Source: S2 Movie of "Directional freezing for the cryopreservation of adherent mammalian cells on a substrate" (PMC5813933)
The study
The authors freeze epithelial cell layers while still attached to glass coverslips, using computer-controlled cold stages, and test how freezing speed, later cooling rate and the concentration of the cryoprotectant DMSO affect the cells after thawing.

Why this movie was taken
It shows the directional freezing step live, at 20x. A layer of IEC-18 cells (rat intestinal epithelium) on a coverslip, in culture medium with 10% v/v DMSO, is moved at 30 µm/sec across a 2 mm gap between a warmer and a colder metal block, towards the colder one; the stated equivalent cooling rate is 3.8°C/min. Freezing is started from a frozen drop of water touching the sample. The camera does not move; the sample does. Single greyscale panel, no fluorescent marker. Printed below the image: a clock (49:22 to 49:44, apparently min:sec), T1 and T2 (about -7 and -1°C, apparently the two block temperatures), the speed (0.03 mm/sec) and 0.00°C/sec. 219 frames. Scale bar 50 µm.

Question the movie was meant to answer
How does ice grow in the medium around attached cells during directional freezing at this speed, and where is the ice front relative to the cells and the image frame over time?

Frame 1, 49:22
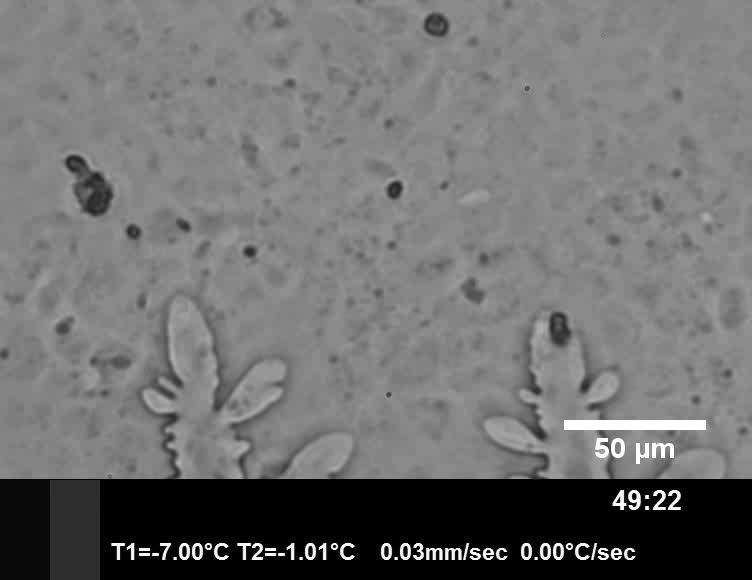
The system is a sheet of IEC-18 rat intestinal epithelial cells, spread on glass and joined to their neighbours, under medium containing 10% DMSO. As the sheet moves toward the colder block, water in the medium crystallises onto ice seeded at the sample's edge. Ice excludes salt and DMSO, so the remaining liquid becomes more concentrated and freezes at a lower temperature. In slow freezing generally, cells then lose water by osmosis; DMSO, which crosses the membrane, limits the salt concentration they face. Cells that cannot lose water fast enough risk ice inside them, which in other monolayers can spread from cell to cell. The experiment asks how ice advances around these attached cells when the front is guided at 30 µm/s.

Ice has already entered the field as two dendrites roughly 130 µm apart, with rounded tips, side branches and scalloped trunks, a form expected when rejected solute destabilises a smooth front. Liquid channels remain between them, and the layer ahead appears unfrozen. The flat cells give so little contrast that their borders and any shrinkage cannot be judged. The compact dark bodies are probably debris or rounded, dying cells; one overlaps a dendrite tip, though its depth relative to the ice is unclear.

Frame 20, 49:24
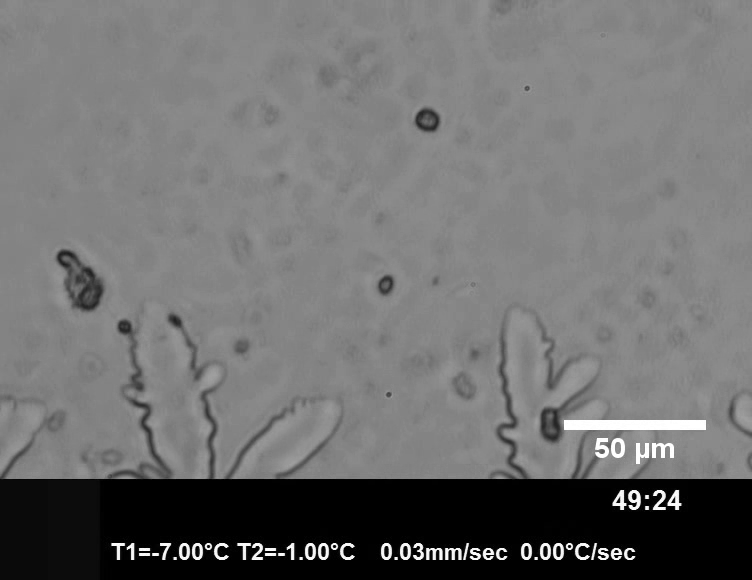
Ice keeps growing through the medium toward the warmer side about as fast as the cell sheet is carried toward the cold. The sheet moves about 33 µm while the right-hand tip holds its place along the gradient and the left-hand tip, growing blunt, slips back about 2 µm. Growth and transport nearly balance, as expected if tips track a roughly constant temperature. Relative to the cells, both tips grow roughly 10° to the same side of the transport direction.

The right-hand tip divides as it passes the dark body: one lobe continues along the free side as the new tip, while two buds beside the body lengthen into arms. The body may block part of the tip or trap rejected salt and DMSO, though spontaneous branching is possible. It now lies about 40 µm behind the tip, and the left-hand tip has slipped between two small bodies. All three travel with the sheet, so ice is not visibly pushing them; they are probably attached.

More ice arms enter at both flanks. Cell texture fades through a focus shift, so it says nothing about shrinkage or intracellular ice. Trunk edges stay crisp although the left-hand tip is faint, so ice may lie at a different depth, possibly above the cells.

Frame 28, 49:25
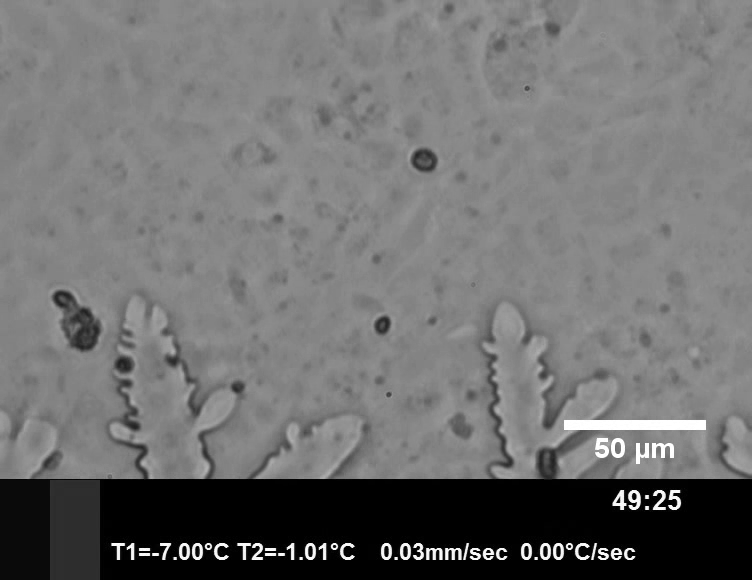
Ice keeps pace with the cell sheet: the sheet moves about 14 µm toward the cold while the two leading tips hold position or gain a few micrometres, so ice extends roughly 15 µm over new cells. What changes is the shape of the front. The left-hand tip splits into two lobes with a narrow liquid groove between them, and closely spaced side lobes sharpen along both trunks. Salt and DMSO rejected at a broad tip probably build up at its centre and slow freezing there, while protrusions reaching fresher liquid grow faster.

A side arm of the left-hand dendrite lengthens until it meets a small dark body, and the trunk spreads around two others. All three still travel with the sheet, supporting attachment.

Granular cell detail ahead of the ice returns with focus, so it is not a freezing response. Ice edges are crisp at this focus too, so the earlier inference that ice lies above the cells is weaker. Cell shrinkage and intracellular ice remain unresolved.

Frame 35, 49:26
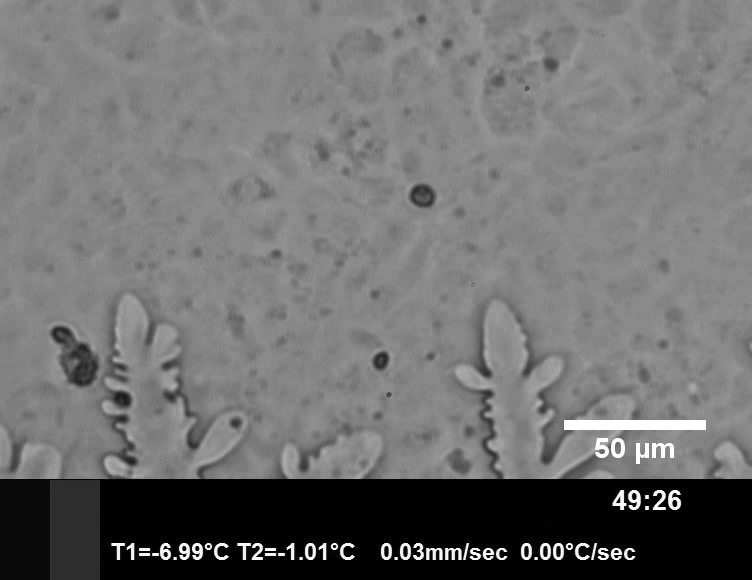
Ice growth is now a competition between neighbouring tips. The cell sheet moves about 13 µm toward the cold while the two leading tips hold their place along the gradient, so ice extends about that far over new cells. The split left-hand tip resolves: one lobe keeps pace and broadens, while its partner gains only about half as much and drops back. An older side arm of the left-hand dendrite, which has grown out between the two leaders, also lags. Losing tips probably sit in liquid enriched with salt and DMSO rejected by their neighbours. Behind the right-hand tip, two shoulder buds extend into a nearly symmetrical pair of arms, suggesting branching along preferred crystal directions.

The left-hand side arm reaches the small dark body and spreads past it. The body still travels with the sheet and is now visible within the ice outline, so it was overgrown or engulfed rather than pushed.

Ahead of the ice, some granular cells and faint borders are now discernible as focus improves, but cells beneath the ice remain unreadable.

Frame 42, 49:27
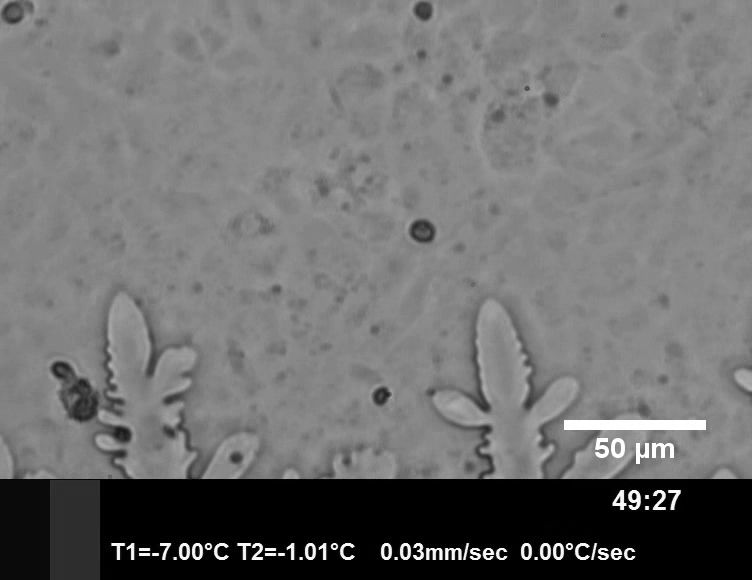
The two leading dendrites keep their lead and their shared sideways drift. The cell sheet moves about 12 µm toward the cold without sideways motion, while both tips hold their distance along the gradient and shift about 2 µm to the same side. They therefore grow over new cells roughly 10° off the heat-flow direction, much as they have from the start. The shared tilt suggests preferred crystal axes, and perhaps one parent crystal, are steering growth.

The losing lobe of the left-hand tip gains only 4–5 µm, turning outward and subdividing. The left-hand dendrite's older side arm, between the leaders, falls almost out of view, probably slowed by solute-enriched liquid. The right-hand dendrite's paired arms gain about 8–10 µm into the open channels; one reaches a small dark speck travelling with the sheet. A new ice arm enters at the right-hand flank.

The large dark clump stays attached in liquid almost touching the left-hand trunk. Faint cell borders ahead show no visible response, so any shrinkage must occur nearer the ice or be too subtle to see here.

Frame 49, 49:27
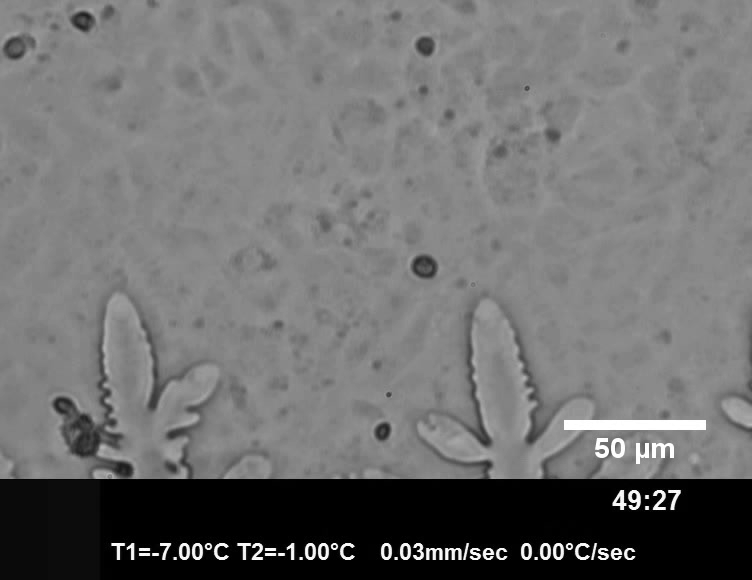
Ice keeps growing along directions probably set by its crystal lattice as well as by the temperature gradient. The cell sheet moves about 12 µm toward the cold while both leading tips hold position along the gradient and keep drifting to the same side. The failed lobe of the left-hand tip stops competing and becomes a side arm: it lengthens about 10 µm obliquely, into open liquid. It now lies nearly parallel to the matching arm of the right-hand dendrite, whose paired arms each gain about 7 µm. These arms leave their trunks at roughly 60°, as expected for hexagonal ice, which in other freezing solutions grows fastest along six directions in its basal plane [PMC10266019]. This strengthens the idea of shared crystal orientation.

One right-hand arm grows past the small speck, now faint inside its outline, while side lobes of the left-hand trunk reach the large clump. Neither is pushed relative to the sheet. Cells ahead show no visible response.

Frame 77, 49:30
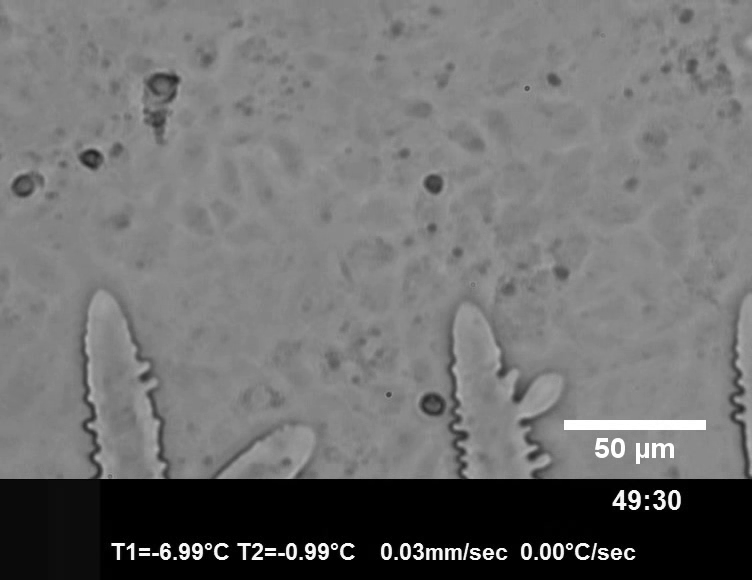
The ice has settled into steady, tilted dendrites that share one growth direction. The cell sheet moves about 48 µm toward the cold, with slight sideways drift, while both leading tips hold position along the gradient. Relative to the cells they grow about 11° off the heat-flow axis. A third, parallel tip enters the field level with them, strengthening the idea of shared crystal orientation. By scale bar and clock, the sheet travels slower than the stated 30 µm/s.

Side branching becomes lopsided. The left-hand dendrite's arm lengthens roughly 40 µm, about 60° from its trunk's growth direction. On the matching flank of the right-hand dendrite, a shoulder bud becomes a rounded arm; the opposite flanks stay scalloped. Arms on the favoured flank point more toward warmer, probably less concentrated liquid.

A round body passes beside the right-hand trunk without being displaced relative to the sheet. A granular patch of cells now lies in liquid behind the tip line, its pattern recognisable; no shrinkage is evident.

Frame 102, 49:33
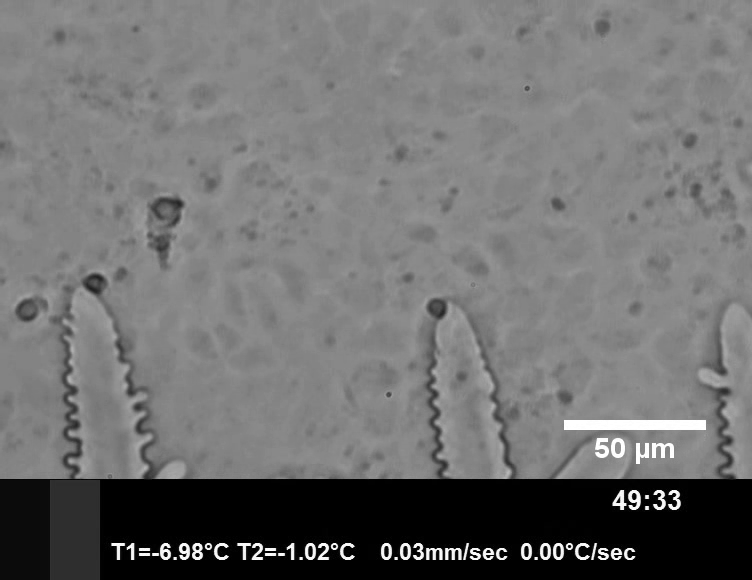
The ice holds a steady state: the cell sheet moves about 44 µm toward the cold, and both leading tips keep their place along the gradient, so each grows about 45 µm over new cells at the same 11° tilt. Warmer-side cells therefore meet the tips in sequence.

Both tips now reach dark rounded bodies. Neither body shifts relative to its neighbours, so there is no visible pushing so far. A small speck already lies unmoved within the right-hand dendrite's outline, consistent with ice overgrowing attached material.

The right-hand dendrite's arm lengthens about 30 µm, still some 55–60° from its trunk. The left-hand dendrite's long arm instead breaks into lobes, lags and leaves the field, probably slowed by rejected salt and DMSO; a newer shoulder bud elongates behind the tip. The third dendrite sprouts an arm on the opposite flank, so the favoured-flank bias is not absolute.

Cells now between the dendrites, just behind the tips, keep a recognisable outline pattern, with no detectable shrinkage.

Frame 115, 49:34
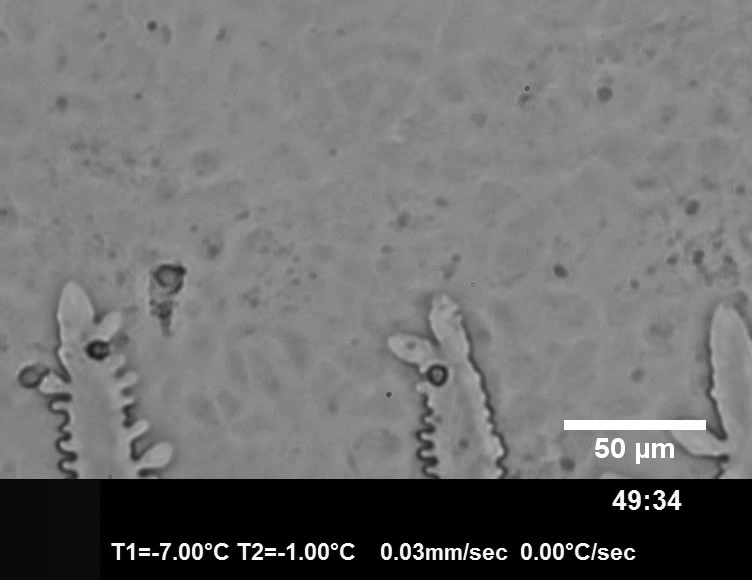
The ice grows around and past attached bodies, and the encounter reshapes its tips. The sheet moves about 23 µm toward the cold while all three leading tips keep station or gain about 2 µm. The two tips that had reached dark bodies engulf or overgrow them without shifting them relative to the sheet. Each dendrite then divides just beyond its body: the main tip continues on the free side as a narrower spear, still tilted, and a new lobe emerges on the body's side. The unobstructed third tip stays whole.

The bodies, probably attached rounded cells, may block part of the tip or disturb the escape of salt and DMSO, triggering the split; spontaneous splitting remains possible. The left-hand tip's earlier split also followed passage between two bodies, so solute build-up alone may not explain it.

A left-hand side arm now touches another body, which also stays put. Flat cells between the dendrites keep their pattern, with no resolvable shrinkage.

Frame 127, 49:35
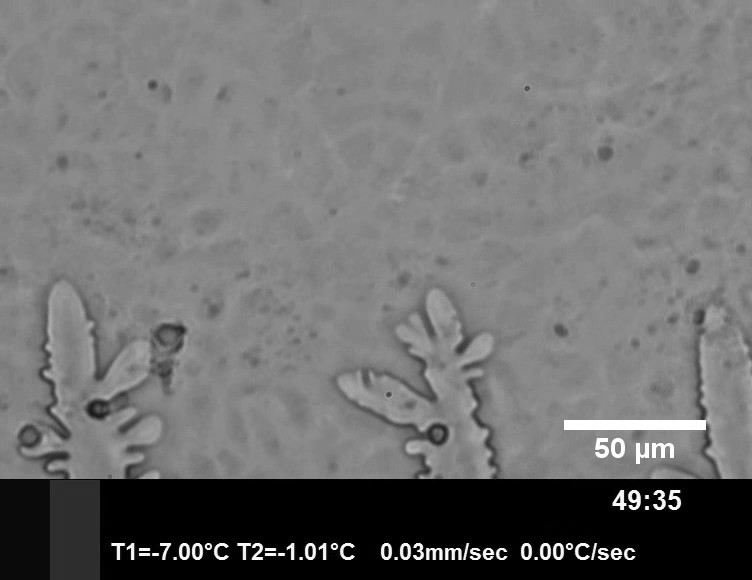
The ice recovers from its encounters with attached bodies. As the sheet moves about 21 µm toward the cold, the leading tips stay within about 2 µm of their places, still tilted, while the two newly split lobes become side arms. The left-hand lobe lengthens about 14 µm and the middle dendrite's about 20 µm. They grow on opposite flanks at roughly 55° from their trunks, so the bodies may trigger branches whose direction the crystal lattice then sets.

The middle tip crosses fine granules in the layer and divides into several fingers. The central finger takes the lead and the others diverge, suggesting small irregularities can also seed branching. The third tip now reaches granular material and becomes blunter and rougher.

The left-hand arm reaches the large clump, and another arm wraps the neighbouring body, with no clear displacement of either. A small speck inside the middle dendrite's new arm also travels with the sheet, so ice has overgrown or engulfed it without pushing it. Cells between dendrites still show no resolvable shrinkage.

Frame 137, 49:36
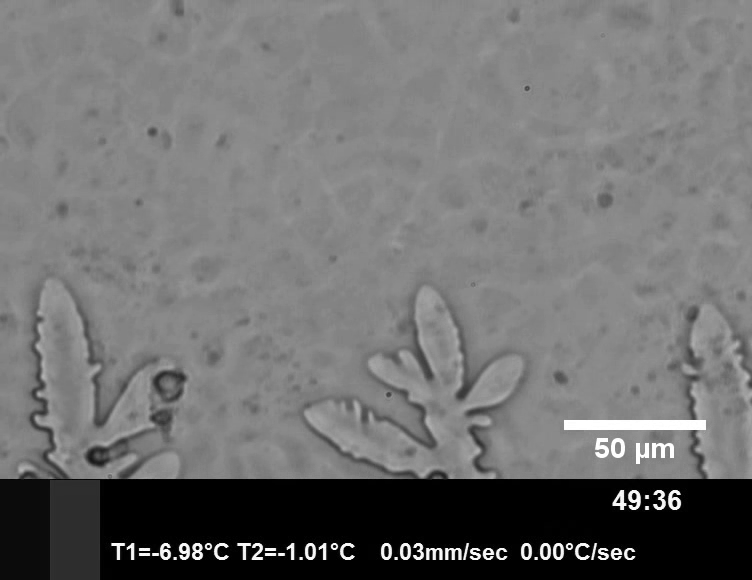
The ice regains orderly growth after its disturbances, except where an attached clump stands in the way. As the cell sheet moves about 16 µm toward the cold, the three leading tips keep station within about 1 µm and hold their tilt. The middle dendrite's central finger becomes the clear leader, while its right-hand neighbour gains about 14 µm and its notched left-hand neighbour about 11 µm. These diverge at roughly 50–60° from the trunk, so fingers seeded by the granules are becoming lattice-guided side arms. The third tip also tapers again after its rough patch.

The left-hand dendrite's arm stalls sideways against the clump and broadens, then pushes a thin lip around the clump's warmer side. The clump travels with the sheet, so its attachment outlasts any push. It probably blocks part of the arm, leaving growth to continue through open, less concentrated liquid. Flat cells between dendrites remain faint, with no resolvable shrinkage.

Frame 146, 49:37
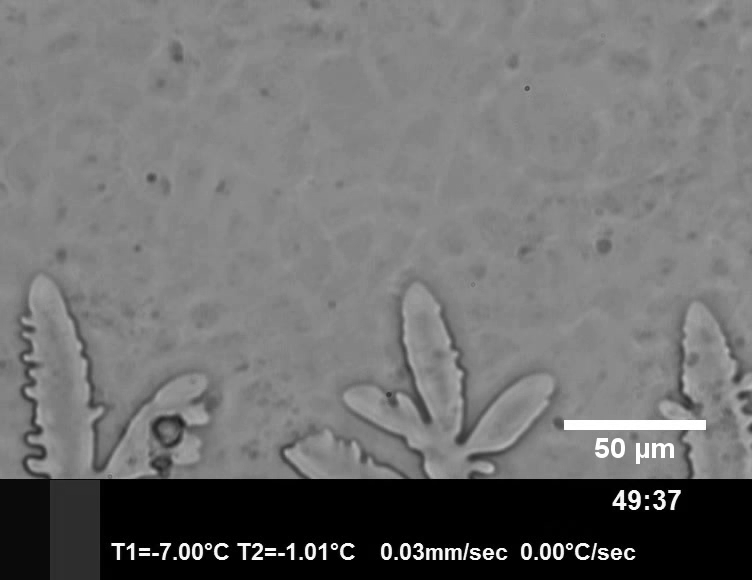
The ice gets past the attached clump that had stalled it. As the cell sheet carries the clump about 16 µm toward the cold, the thin lip on its warmer side lengthens about 17 µm into a rounded finger, then two shorter lobes emerge on its far side. The clump stays in place within the sheet, now nearly enclosed in the ice outline. This supports partial blocking with growth continuing around it, although ice may also have passed above it. The obstacle seems to divide the arm rather than stop it.

The three leading tips still keep station and tilt. The middle dendrite's upper side arms gain about 11–14 µm, but its lower arm only about 8 µm; that arm becomes blunter and lobed, probably as rejected salt and DMSO accumulate around it. The third dendrite overgrows a small dark body without splitting its tip, so such contact does not always cause division. Faint cell outlines ahead show no resolvable shrinkage.

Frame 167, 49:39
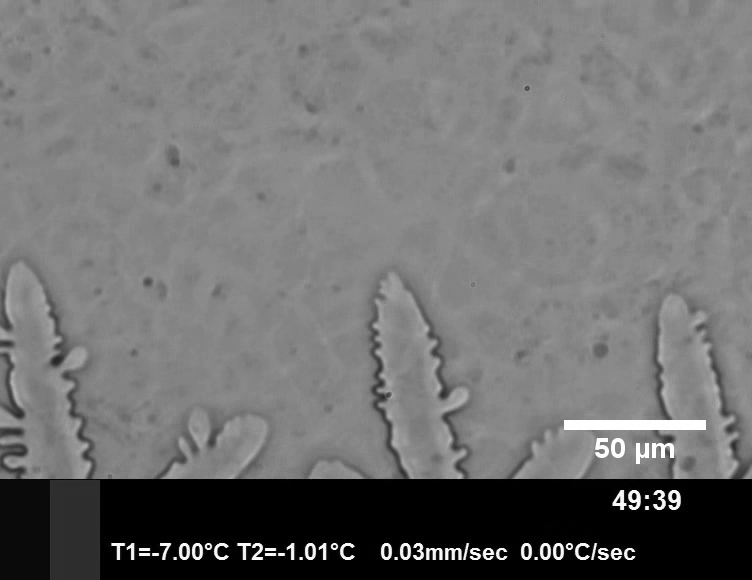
The ice front is now slightly outrunning the sheet's transport: as the cells move about 36 µm toward the cold, the three leading tips gain another 3–5 µm along the gradient. Each therefore grows about 40 µm over new cells, still tilted about 10°. The tips probably still follow near-constant undercooling, edging toward slightly warmer liquid.

The left-hand tip meets a small dark body at its edge without splitting. A notch persists at the body, then a lobe emerges beside it and swells on a narrow neck. The body stays fixed in the sheet, so an obstacle at a dendrite's flank may seed a branch while the main tip continues.

Free of the clump, the left-hand arm extends about 31 µm at roughly 55° to its trunk. Several buds rise on its warmer edge, but one outgrows the rest, probably by reaching liquid less enriched in rejected salt and DMSO. Similar budding on the middle dendrite's arm, without a visible body, suggests obstacles are not required. Cells between dendrites show no resolvable shrinkage.

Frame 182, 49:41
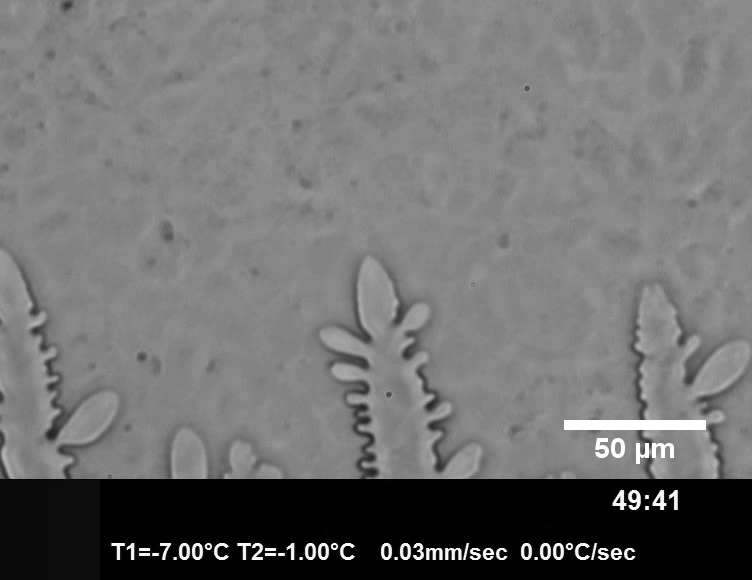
Each main tip now renews itself by competition among its own lobes. As the cell sheet moves about 26 µm toward the cold, the leading tips gain a further 3–5 µm along the gradient, growing about 30 µm over new cells at the same tilt. The middle dendrite's serrated tip gives rise to one smooth spear, while neighbouring lobes on both flanks lengthen into side arms. No body is visible at this split, which supports instability driven by rejected salt and DMSO, though subtle cell-surface roughness remains possible.

The left-hand dendrite's bud beside the fixed dark body grows about 17 µm into a smooth arm roughly 60° from its trunk, while a bud on the third dendrite gains about 25 µm in a similar direction. On the older left-hand arm, the broad tip breaks into lobes and falls behind a secondary branch growing almost straight toward warmer, probably fresher liquid. Cells between the dendrites still show no resolvable shrinkage.

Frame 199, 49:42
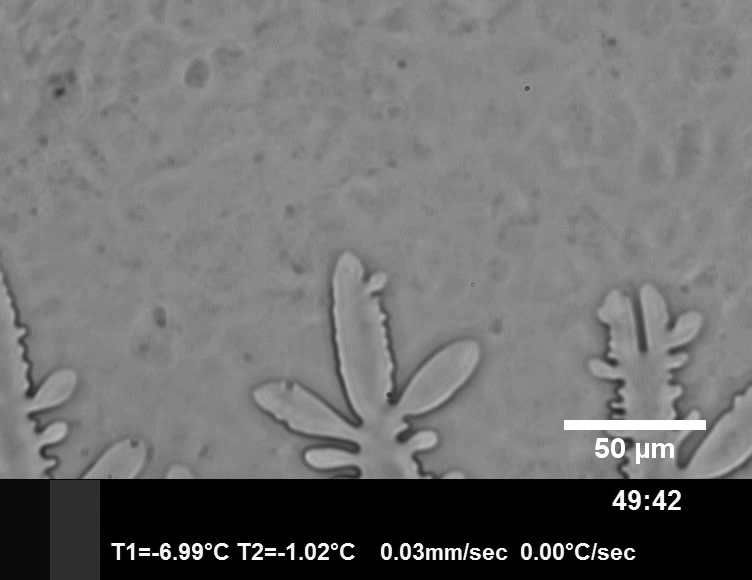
The ice front is coming back into step with transport: as the cell sheet moves about 30 µm toward the cold, the middle dendrite's tip gains only 1–2 µm along the gradient and keeps its tilt. The earlier outrunning has stopped but is not undone, since this tip remains about 8 µm nearer the warm side than at 49:37.

The two visible tips now behave differently. The middle spear lengthens whole, while the arms at its base each gain about 23–26 µm on opposite flanks. Both lie roughly 55–60° from the trunk, strong support for lattice-guided branching. Its scalloped flank then buds a lobe on a narrow neck just behind the tip. The third dendrite's blunt, serrated tip instead divides, stops gaining and begins to slip back, leaving a liquid groove about 20 µm long between nearly equal lobes. No body is visible there, so salt and DMSO trapped between the lobes probably keep the groove unfrozen.

Cells ahead show faint, unchanged outlines; shrinkage and intracellular ice remain unresolved.

